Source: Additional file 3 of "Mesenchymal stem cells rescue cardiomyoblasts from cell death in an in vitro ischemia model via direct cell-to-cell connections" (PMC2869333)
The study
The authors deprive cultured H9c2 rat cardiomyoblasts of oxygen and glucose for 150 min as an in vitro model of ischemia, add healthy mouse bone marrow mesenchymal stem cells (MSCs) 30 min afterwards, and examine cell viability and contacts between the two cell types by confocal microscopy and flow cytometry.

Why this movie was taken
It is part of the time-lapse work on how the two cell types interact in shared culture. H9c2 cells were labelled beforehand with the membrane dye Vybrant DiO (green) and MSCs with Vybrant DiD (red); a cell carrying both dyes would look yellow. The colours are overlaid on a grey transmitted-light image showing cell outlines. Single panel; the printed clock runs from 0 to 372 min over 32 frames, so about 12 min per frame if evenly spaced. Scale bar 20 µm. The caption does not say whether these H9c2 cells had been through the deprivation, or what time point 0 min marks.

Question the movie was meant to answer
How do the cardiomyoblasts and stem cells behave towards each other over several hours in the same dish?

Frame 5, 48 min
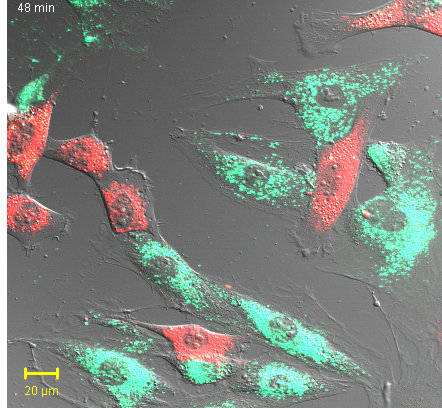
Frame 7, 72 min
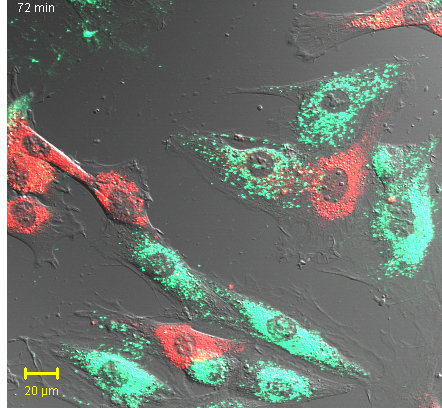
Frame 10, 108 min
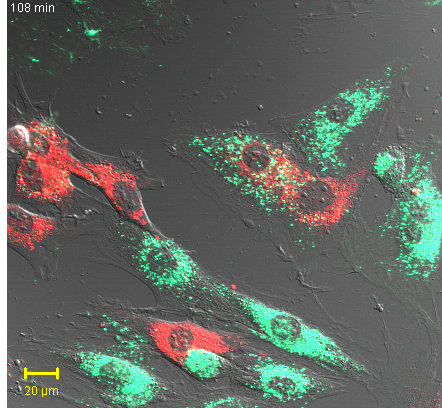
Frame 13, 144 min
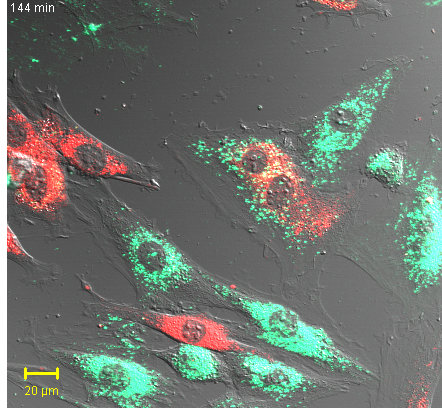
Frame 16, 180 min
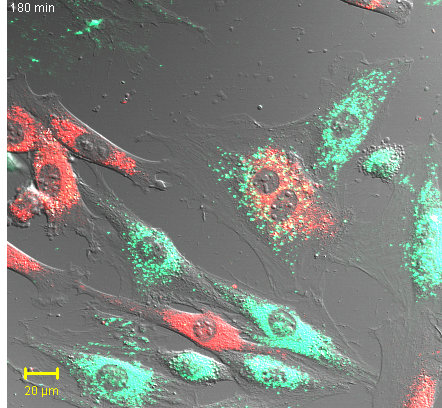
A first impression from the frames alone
Cell contents reorganise in a fixed order: vesicles first, then MSC nucleus, then H9c2 nucleus, then leftover vesicles. Frames: DiD vesicles gather round the H9c2 nucleus (60-108 min) while the nuclei are still about 43 µm apart. The MSC nucleus then jumps about 17 µm (120-132 min), leaving many DiD vesicles behind. The H9c2 nucleus makes most of the next approach (144-180 min), and the trailing DiD vesicles are gathered in by about 216 min. Inference: vesicles and nucleus are moved separately, as if the H9c2 microtubule centre captured MSC cargo first. The pause near 26 µm suggests two mechanisms, for example motor pulling and then contraction of the joined cell. Knowledge: dynein moves newly fused nuclei in cultured myotubes (PMC9917663). Whether a mixed hybrid of this kind uses it is not shown here.

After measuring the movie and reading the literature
Fusing cells: dye mixes first, nuclei follow
In the one fusion filmed (1 of 1), the stem cell's red membrane dye began to ring the heart-muscle-type cell's nucleus within about half an hour, while the two nuclei stayed about 40-46 µm apart for an hour before the stem cell's nucleus moved most of the way across in a single 12-minute frame interval.

This movie holds one fusion, so everything here is 1 of 1. None of the paper's other three movies gave a second that I could follow, so a 'fixed order' cannot be tested. Nor can a cause: there is no cytoskeleton or organelle marker, no inhibitor, and frames are 12 min apart.

What is seen is clear. There is no red dye round the H9c2 nucleus until 48 min. From 60 to 120 min the red part of a ring round it rises from 4% to 57%, while the nuclei stay about 40-46 µm apart. Between 120 and 132 min the stem cell's nucleus moves 16-18 µm towards a nearly still H9c2 nucleus, leaving a pool of red behind. The H9c2 nucleus then closes to about 18 µm by 180 min, and the red tail is gathered by about 216 min. Debris does not drift and other cells change normally across the jump.

Several measurements go against the first reader's account, or mine. The pause softens to slow approach in automatic tracking. In the last approach both nuclei travel the same way and the H9c2 nucleus catches up. The jump is not special: one unfused stem cell, by eye, moved its nucleus about 25 µm in one interval, from a position between separate dye pools. Dye transfer is unequal but not one-way: at 120 min red covers 73% near the H9c2 nucleus and green 21% near the stem cell nucleus, and the green includes earlier overlap.

The early red includes a thin rim at the nuclear edge, up to 20 of 24 sectors, absent in 5 of 5 usable unfused H9c2 nuclei. But unfused stem cell nuclei score 11-17 of 24, so packed granules could look alike. Nuclear envelope or ER labelling is an inference at about even odds, and capture by a microtubule centre is untested.

The paper shows the same event in Figure 5, where the order can be seen, but the text gives only a 4 h duration. Figures 2-4 and 6 do not show the sequence. The nearest paper opened, PMC4498233, saw soluble labels cross within 5 min and reshaping over an hour. PMC3572044 scores dye mixing and nuclear centralisation separately. A review states that newly fused myoblast nuclei move by dynein. What remains new is small: the timed order of membrane dye and both nuclei in one pair. Minute-scale imaging with ER and nuclear-envelope markers over many fusions would decide it.

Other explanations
(a) H9c2 microtubule centre captures MSC cargo, then the nucleus (first reader): about 30% for the cargo part. For: red reaches the H9c2 nucleus much more than green reaches the MSC nucleus (0.73 against 0.21 at 120 min). Against: green does go in; the labels differ in density; no marker.
(b) Ordinary MSC motility drives the jump: about 35%, not excluded. One unfused MSC (1 cell, read by eye) moved its nucleus about 25 µm from frame 4 to 5, and before that the nucleus lay between two DiD pools. Neither step size nor nucleus-dye separation needs fusion.
(c) Narrow neck passes dye and holds the nucleus until it widens: about 25%. For: dye first, abrupt nucleus, elongated at 132 min. Against: joined region looks broad by 84-96 min, though overlap hides the true neck.
(d) Two mechanisms shown by a pause: about 15%. Three frames only, and the automatic fit shows slow approach.
(e) Overlap without fusion or dye uptake alone: under 5%.
(f) Missing frame or drift: rejected.

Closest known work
Nearest: PMC4498233 (opened), live hMSC-rat cardiomyocyte fusion: soluble labels cross both ways within 5 min, contour changes over about 1 h, nuclei stay separate. Same: contents mix long before reshaping. Differs: soluble proteins, and no dye-then-nucleus order in the passages read.
PMC3572044 (opened): rat MSC-cardiomyocyte pairs, DiI/DiO; scores 'fluorescence mixing, nuclei centralization, and membrane reorganization' separately. Differs: no timed order in the passages read.
PMC9917663 (opened; review citing Cadot 2012, searched for but not found): newly fused C2C12 nuclei move to central nuclei by dynein. Differs: myotubes.
PMC2788420 (opened): non-muscle nuclei gain centrosome proteins after fusion with differentiating myoblasts, 13% at 6 h; slower than this movie.
PMC5085977 (opened): dye mixes through a 3 µm slit that retains nuclei.
Left as new: only the timed order of membrane dye against both nuclei in one spontaneous MSC-H9c2 pair.

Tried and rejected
Drift and missing frame. Red dot at (232,286) dropped as fiducial: it moves. Values before frame 6 in a check use frame-6 positions. 'Mostly one-way' transfer: withdrawn after the symmetric near/far test. 'Rim proves nuclear envelope': withdrawn, since the unfused-MSC controls also score; some of those fits were off-centre. Colour bleed as cause of the rim: rejected, no rim in 5 of 5 usable unfused H9c2. File 4 as a repeat: no traceable fusion.

